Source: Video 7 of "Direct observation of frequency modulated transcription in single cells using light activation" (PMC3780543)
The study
The authors put an artificial reporter gene, controlled by a chimeric ecdysone receptor, into human U2-OS cells. The gene is turned on by the steroid ponasterone A. They image its RNA in single cells to ask how steroid relates to gene activity over time.

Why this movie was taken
Most of the work uses the reporter integrated into the genome by lentivirus. Here the same plasmid is transiently transfected, so it is not integrated into chromatin and can be present in many copies per nucleus. The reporter RNA carries 24 MS2 stem loops. All signal (greyscale) is MS2 coat protein fused to YFP, made constantly and sent to the nucleus by a localization signal; it binds the loops, so reporter RNA can be seen as spots above the diffuse YFP. The related figure uses 50 µM ponasterone A added at 0 min; this movie's own caption does not state the dose or time of addition. Single z-plane, 200 ms exposure, one frame every 30 min, 37°C; clock in minutes at upper left. Scale bar 4 µm.

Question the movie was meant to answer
When and where does reporter RNA appear in cells carrying the non-integrated plasmid, and how does the signal behave over time?

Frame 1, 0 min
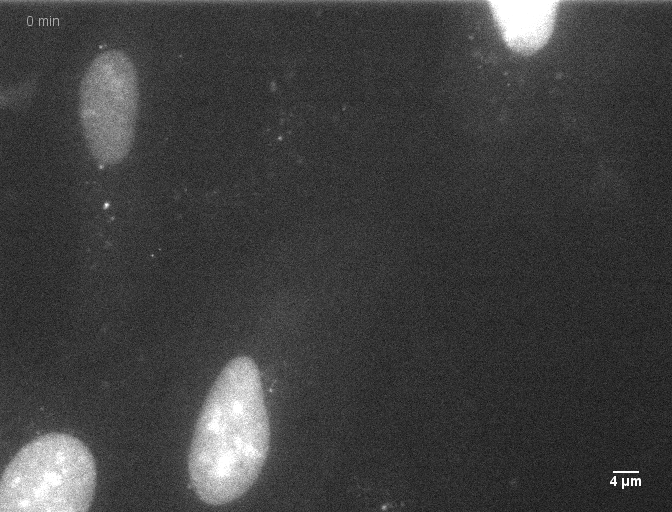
Each U2-OS cell here carries a simple steroid switch. Ponasterone A, an insect steroid with no native receptor in human cells, binds the chimeric ecdysone receptor, which then drives transcription of the reporter. Each transcript carries 24 MS2 loops, so bound coat protein-YFP should make an active plasmid, or a cluster of plasmids, stand out as a spot where nascent RNA accumulates. Released RNAs would spread through the nucleus and be exported. Because this template is transiently transfected, copy number and chromatin state probably vary between cells, and some cells may have no plasmid. The movie tests whether genomic integration is needed for the pattern of the response.

At 0 min, nothing clearly indicates induced transcription. The localization signal holds unbound coat protein in the nuclei, and the four visible cells express it at very different levels, from one dim nucleus to one saturated at the field edge. The dim nucleus is nearly uniform. Two brighter nuclei contain several broad patches, which are probably nucleoli, where such fusions often collect, although uninduced reporter RNA cannot be excluded. The few faint puncta outside nuclei are ambiguous: they could be vesicles, transfection debris or leaked RNA. Their presence at the start makes them a baseline for judging later spots.

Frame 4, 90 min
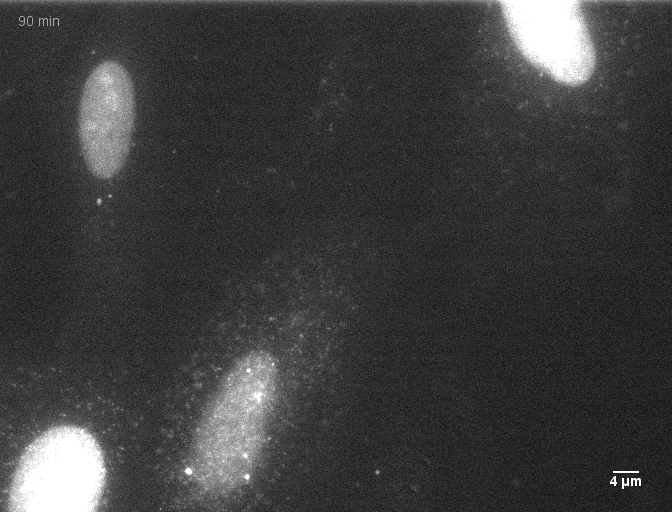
The reporter has switched on in the lower central cell, and its RNA is now reaching the cytoplasm, so integration is not required for expression. At 30 min this nucleus still held its broad patches. By 60 min they had given way to many fine puncta, which could be released transcripts or many separately active plasmids, as expected for a multi-copy template; a few more puncta lay just outside the nucleus. One very bright spot also appeared by 60 min, just outside the nuclear edge, before any comparably bright spot inside, so it is more likely an aggregate of RNA and coat protein than an active plasmid. By 90 min puncta fill the surrounding cytoplasm and several larger spots stand out within the nucleus, candidate active plasmids or plasmid clusters.

The nucleus dims by roughly a quarter between 30 and 90 min while its outline stays about as sharp and the dim neighbour's nucleus brightens. Bleaching or focus therefore explain it poorly, and exported RNA carrying coat protein out is the better explanation. Loss of the patches as RNA appears favours unbound protein in nucleoli over uninduced RNA.

The lower-left cell also gains cytoplasmic puncta by 90 min, but its nucleus has brightened into saturation, hiding any transcription sites. The dim cell shows no clear response, perhaps lacking plasmid or enough receptor. If steroid was added at 0 min, visible RNA output began between 30 and 60 min.

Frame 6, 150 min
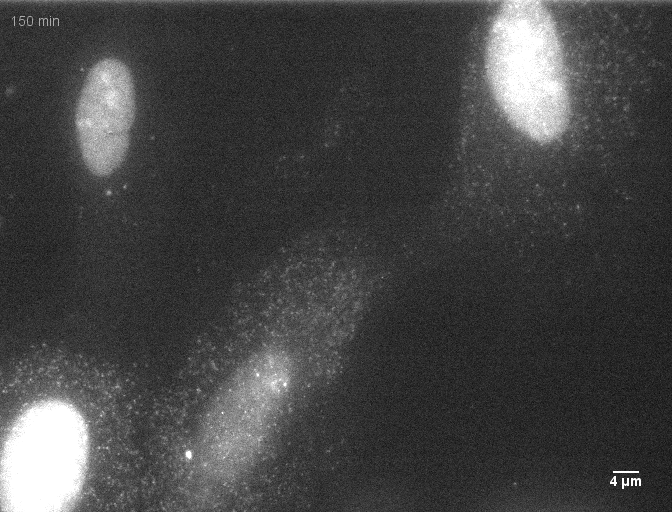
Export is outpacing RNA decay in three cells, so reporter RNA keeps building up in their cytoplasm. In the lower central cell, dense puncta now fill the cytoplasm and its nucleus has dimmed further, though it is still roughly three times as bright as the cytoplasm beside it. Transcripts are probably carrying coat protein out faster than import replaces it, although the blurred nuclear edge suggests that focus also contributes.

Two spots near one end of this nucleus were large and bright at 120 min, but only smaller, dimmer spots remain there at 150 min. Those plasmids may be transcribing less, but scarce free coat protein or movement out of the single plane would look the same. The bright spot just outside the nuclear edge persists, which again favours an RNA aggregate over an active plasmid.

The lower-left and upper-right cells also gain cytoplasmic puncta, and the upper-right nucleus is less saturated, consistent with coat protein leaving it. The dim cell shows clearer nuclear patches, probably nucleoli, but no comparable cytoplasmic RNA.

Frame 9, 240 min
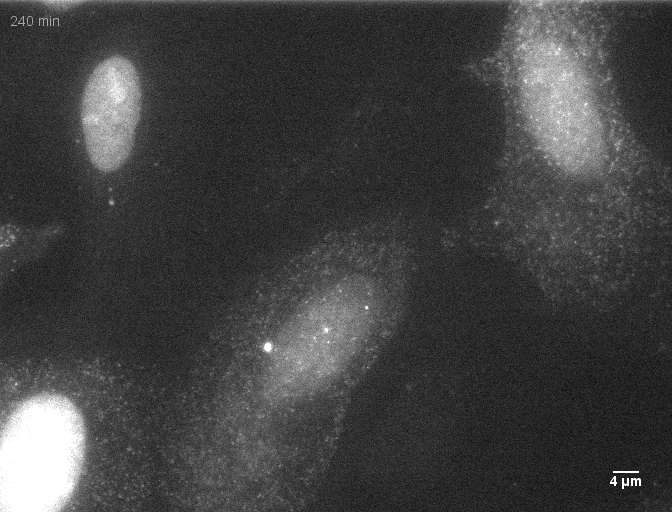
The upper-right cell now repeats, later, what the lower central cell did: reporter RNA appears to be drawing coat protein out of the nucleus. This nucleus was still largely saturated at 150 min but had lost at least a third of its signal by 240 min, most of it by 210 min, and is now only about two to three times as bright as the cytoplasm beside it. Fine puncta emerge within it, and cytoplasmic puncta become denser. The dim, non-responding cell keeps a steady nucleus with its patches, so bleaching is an unlikely explanation. The delay probably reflects this cell's larger coat-protein pool, slower RNA output, or both.

In the lower central cell, the nuclear plasmids are still active: several bright spots returned by 180 min as the nucleus came into sharper focus, so the dimming at 150 min was not a lasting shutdown. The spots are smaller and fewer by 240 min, which could mean fluctuating transcription, plasmids leaving the plane, or scarce coat protein. The large spot travels with the nucleus just outside its edge, still favouring an aggregate. Cytoplasmic puncta there look fainter, perhaps because limited coat protein is shared among more RNAs, or because RNA is decaying.

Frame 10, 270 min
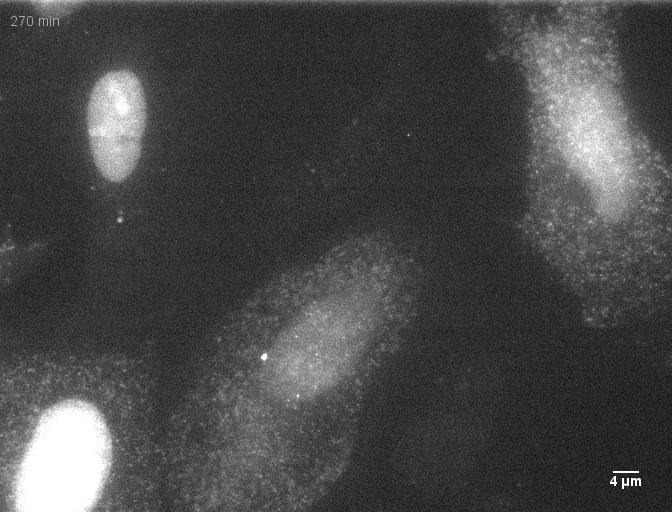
Reporter RNA persists in the cytoplasm of all three responding cells, so after four and a half hours production and export are still at least roughly matching decay. In the upper-right cell both nucleus and cytoplasm have brightened since 240 min as the cell narrowed, with the nucleus up by about a fifth. A thicker cell body would concentrate both signals in this way, so this step does not show further transfer of coat protein out of the nucleus. Its cytoplasmic puncta remain dense.

In the lower central cell, the two brightest nuclear spots of 240 min are gone, leaving only a few small ones in different places. Plasmid output may be falling or fluctuating, but movement through one plane every 30 min cannot separate this from spots leaving focus. Its cytoplasmic puncta are clear again, so their earlier fading was probably focus rather than RNA loss.

The lower-left nucleus remains saturated despite cytoplasmic RNA, suggesting a coat-protein pool far larger than its RNA can deplete. The dim cell still shows no response.

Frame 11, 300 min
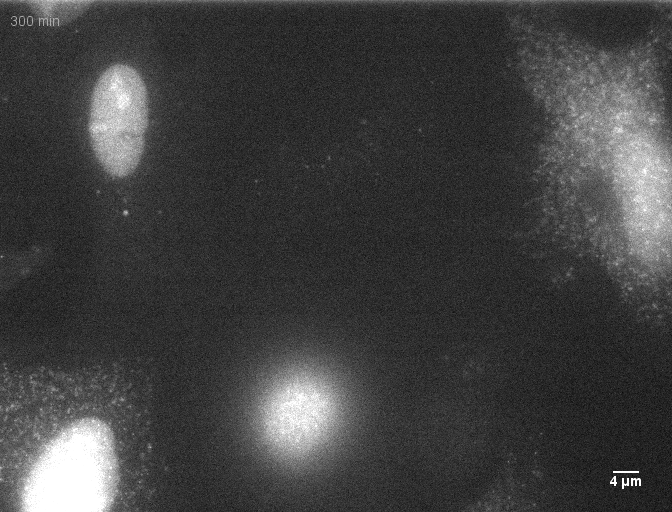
The lower central cell has detached most of its spread body and rounded up within 30 minutes, so its spots can no longer be used to judge transcription. Its flat cytoplasm, fine puncta, nuclear outline and bright aggregate have all merged into one compact, blurred glow. The brightness probably comes from the same coat protein and RNA packed into a taller cell, much of it above the focal plane, rather than a burst of new RNA. Entry into mitosis would explain this, as would rounding before death; no chromosomes or blebs are resolved to decide between them. In mitosis, nuclear envelope breakdown would also mix the nuclear and cytoplasmic pools, and transcription would largely stop.

The lower-left cell's cytoplasmic puncta are little changed, but the tip of its nucleus is no longer fully saturated and shows fine puncta, perhaps the start of coat-protein depletion, though cell shape or focus could do the same. The upper-right cell, moving toward the field edge, keeps dense puncta, so reporter RNA persists in both. The dim cell still shows no response, making a field-wide focus or illumination change unlikely.

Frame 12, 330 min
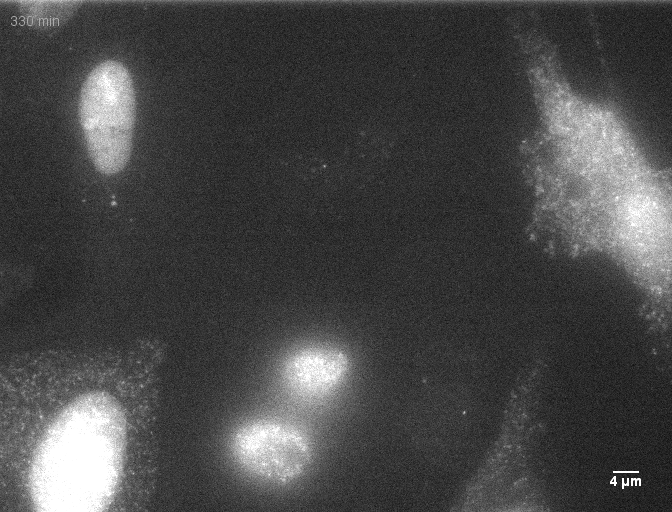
The rounded cell has divided, which settles the earlier choice between mitosis and death: two compact daughters of similar size and brightness now lie where it was. Both carry the bright granular signal, so the coat protein and probably the reporter RNA made before division were shared between them. In the lower daughter the signal surrounds a dimmer region, probably the separated chromosomes or a re-forming nucleus that RNA-bound coat protein has not entered. Any plasmids must have been carried along without being integrated, but neither daughter is flat enough to show whether they are transcribing again.

The upper part of the lower-left nucleus keeps losing saturation while its cytoplasmic puncta persist, consistent with gradual coat-protein depletion, though a focus or shape change is possible. The upper-right cell has contracted further, which could account for its brighter cytoplasm. Another cell with cytoplasmic puncta extends further into view at the lower right. The dim cell still shows no response.

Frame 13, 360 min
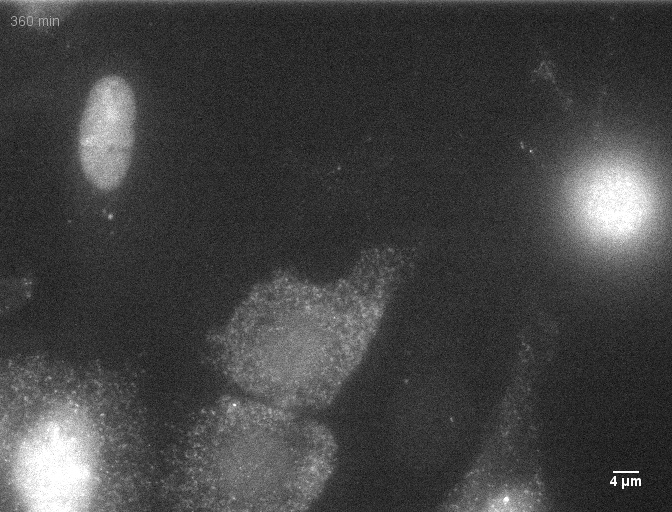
The two daughters have spread and re-formed nuclei within 30 minutes, and both inherited reporter RNA: dense puncta fill each cytoplasm, too many and too soon to be explained easily by new transcription alone. Their signal falls back as they flatten, supporting the view that the mitotic brightness came from cell shape. Each nucleus is a smooth, faint area with few puncta, as expected if the re-formed envelope excludes the old RNA while free coat protein is re-imported. Neither nucleus shows a bright transcription spot, so the plasmids may be silent, lost from the nucleus during division, or out of plane. The bright spot at the lower daughter's edge, near its sister, may be the inherited aggregate.

The upper-right cell has now rounded up, leaving thin strands behind, so its earlier contraction probably led into this. Mitosis is plausible, death not excluded. The lower-right cell brings a nuclear region with a bright spot into view, a candidate active plasmid cluster. The lower-left nucleus is blurred, so its depletion cannot be judged; the dim cell remains unresponsive.

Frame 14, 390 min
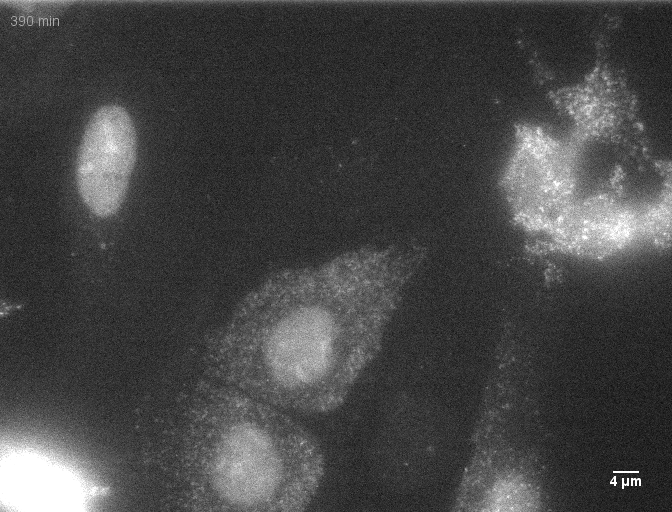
The two daughters are refilling their nuclei with coat protein, and neither shows a bright transcription spot. Each nucleus was barely distinct at 360 min but now stands out clearly above its cytoplasm, with only broad brighter areas that may be re-forming nucleoli. Import, fed by new synthesis or by protein freed from decaying RNA, now seems to outpace removal by exported transcripts, the reverse of the mother before division. Low reporter output after mitosis would explain this, through plasmid loss or silencing, although sites outside the plane remain possible. Cytoplasmic puncta persist but are fainter, consistent with RNA decay; the bright candidate aggregate is no longer seen.

The upper-right cell has respread into ragged, puncta-filled lobes around dark gaps. This argues against death, but whether it divided is unclear. The lower-left cell has contracted into a saturated mass, perhaps entering mitosis. The lower-right cell's nuclear spot is gone, so its activity is uncertain. The dim cell remains unresponsive.

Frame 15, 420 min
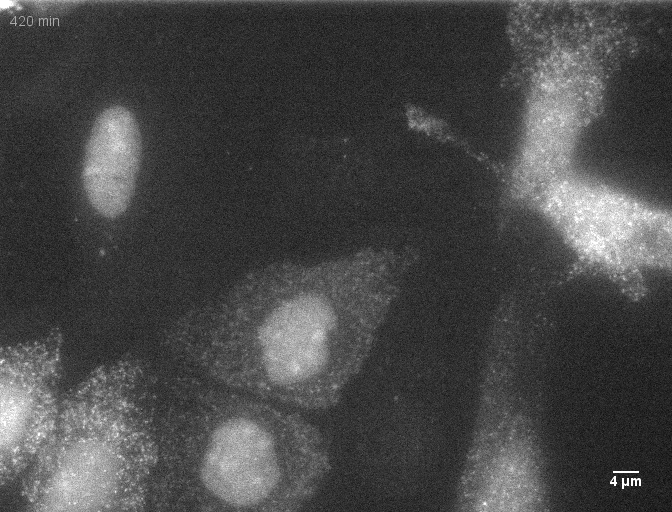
The lower-left cell has divided, confirming that its contraction at 390 min was entry into mitosis: two adjoining daughters have replaced the saturated mass, each with dense cytoplasmic puncta around a brighter nucleus. As in the earlier division, so many puncta so soon point mainly to inherited reporter RNA. Neither nucleus is as saturated as the mother's. Sharing the pool between two cells and incomplete re-import would explain this; envelope breakdown probably also exposed coat protein to cytoplasmic RNA.

The central daughters, about an hour further on, continue their recovery. Their nuclei stand out more sharply while cytoplasmic puncta fade, consistent with reporter RNA decaying faster than it is replaced, although spreading also thins the signal. Neither nucleus shows a clear transcription spot, so low output after mitosis remains likely.

The upper-right cell has stretched into two broad, RNA-filled arms, possibly two daughters, but no boundary is resolved. A bright spot has returned in the lower-right cell's nuclear region, perhaps an active plasmid cluster. The dim cell still does not respond.

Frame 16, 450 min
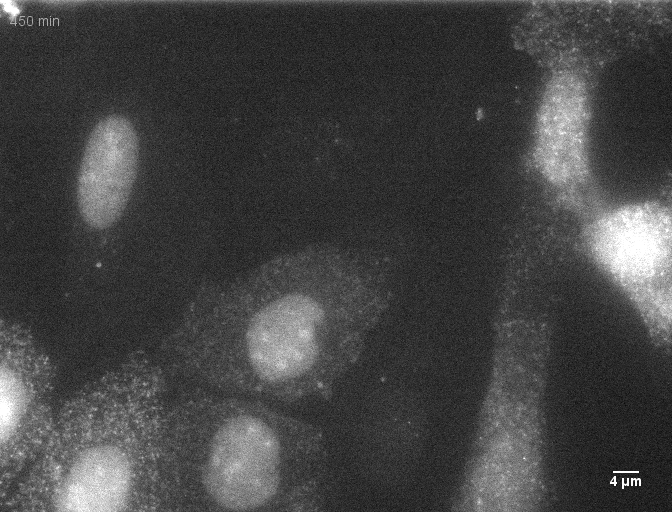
The upper-right cell now looks like two daughters pulling apart. Its two arms have become separate bodies, each with its own bright region, joined only by a thin, dim neck, which favours division over simple respreading. The strand left at rounding has withdrawn or broken, leaving a small remnant. The upper body's bright region is about nucleus-sized and holds fine puncta, but could be a narrow, thick cell body. The other is compact and saturated, from nuclear re-import, thickness, or both.

The lower-left daughters repeat the central daughters' recovery: coat protein is concentrating in their nuclei, one again saturated and the other now sharply outlined, while cytoplasmic puncta persist but look sparser.

In the central daughters, cytoplasmic puncta fade further, consistent with inherited RNA decaying with little replacement. Several small brighter areas lie in their nuclei, most evident in the lower one; these could be nucleoli or weak transcription sites. The dim cell still shows no cytoplasmic RNA, but its nucleus has dimmed by about a sixth since 390 min and its patches and edge have softened. Focus drift or bleaching may therefore now contribute to fading elsewhere, although the central daughters' nuclei stay about as bright as before while their puncta disappear.

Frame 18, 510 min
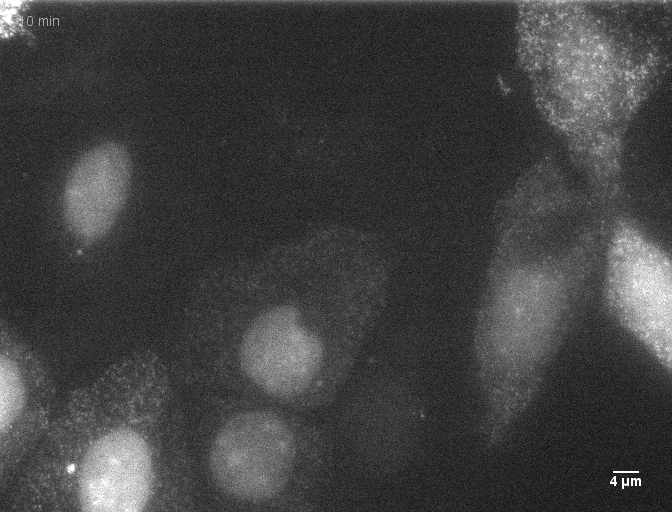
The upper-right daughters have come apart, and reporter RNA remains abundant in the upper one. The bridge between them thinned by 480 min and is no longer clearly continuous at 510 min. As the upper daughter spreads, dense puncta surround a central region only slightly brighter than its cytoplasm, so its earlier brightness was probably largely thickness. Its sister loses saturation as it elongates, again consistent with flattening.

In the older central daughters, cytoplasmic puncta had almost vanished by 480 min and do not return, while coat protein stays nuclear, supporting RNA decay with little replacement. Their nuclei also dim, and the non-responder has been blurring since 450 min, so focus probably exaggerates the loss, but most of the fading came earlier.

The lower-left daughters lose cytoplasmic puncta too. One nucleus regains broad patches from 480 min that resemble those seen before induction, so they are more likely nucleoli refilled with unbound coat protein than renewed transcription. A very bright extranuclear spot beside it, present since 480 min, is probably an aggregate or debris. The lower-right cell moved fully into view by 480 min with a few sharp spots in its nuclear region, mostly lost as that nucleus blurs by 510 min, leaving plasmid activity unresolved.

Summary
Ponasterone A activates the chimeric receptor, which switches on the plasmid reporter. Coat protein binds the RNA loops and marks nascent RNA, then exported transcripts. At 0 min, coat protein was nuclear, with broad, probably nucleolar patches. In the lower central cell, fine nuclear puncta and a bright spot just outside the nucleus, probably an aggregate, appeared by 60 min, and abundant cytoplasmic puncta by 90 min. By 150 min three cells held cytoplasmic RNA. The lower central and, by 210–240 min, upper-right nuclei lost much of their coat protein, probably carried out by RNA, while the lower-left nucleus saturated early and began to lose saturation only from 300 min. Bright nuclear spots in the lower central cell came and went between 90 and 270 min.

That cell rounded by 300 min and divided by 330 min; the lower-left cell divided by 420 min, and the upper-right cell probably by 450–510 min. Daughters apparently inherited RNA. The central daughters then regained nuclear coat protein, while cytoplasmic signal in the upper one fell to about a third between 360 and 480 min, consistent with decay exceeding new output, though spreading and focus add to the loss. The dim cell never visibly responded.

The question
The movie answers partly. Non-integrated plasmid can yield reporter RNA: it appears first as fine nuclear puncta at 60 min, then throughout the cytoplasm by 90 min, with a few larger candidate transcription sites in the nucleus. The fine puncta may be individual active plasmids as well as released transcripts. Cytoplasmic signal builds through 150–240 min, persists until division, and fades in the central daughters from 360 to 480 min. The upper-right cell depletes its nucleus later, so timing varies.

Whether sites pulse or shut off is unclear: single-plane sampling every 30 min, focus shifts, saturation, limiting coat protein and division all intervene. With dose and addition time unstated, and no integrated or untreated comparison within this movie, the delay after steroid cannot be firmly assigned.

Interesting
1. The central daughters keep old RNA but show no clear transcription site from 360 to 510 min. In other work, transfected plasmid can end up in a membrane-bound cytoplasmic container, sometimes after leaving the nucleus (PMC10559310), but can also enter nuclei re-forming at telophase (PMC8776997). Division may thus have expelled or silenced the plasmids, or three hours may be too short for output to recover. I am moderately confident that output is low, but not of the cause. Tagging plasmid DNA and imaging z-stacks through mitosis would separate these.

2. RNA seems to deplete nuclear coat protein in two cells, while the dim non-responder's nucleus is brighter at 240 min than at 0 min, opposite to bleaching. Spot brightness may therefore understate later RNA output. I am fairly confident of this redistribution, but from 390 min the non-responder also dims and blurs, so late fading is less secure. Single-molecule RNA FISH would test it, with RNase and DNase controls because such probes can also detect transfected plasmid in the cytoplasm (PMC6765201); so would varying coat-protein expression.

3. Three responders divided, or probably divided, within about three hours, while the dim cell did not. In U2OS cells given plasmid by a non-viral reagent, expression began only after a mitosis (PMC8776997). The responders may therefore have divided once already since transfection, and the dim cell may not have done so. With four cells, chance or lack of plasmid is possible, so confidence is low. Following cells from transfection onward with a cell-cycle reporter would test this.

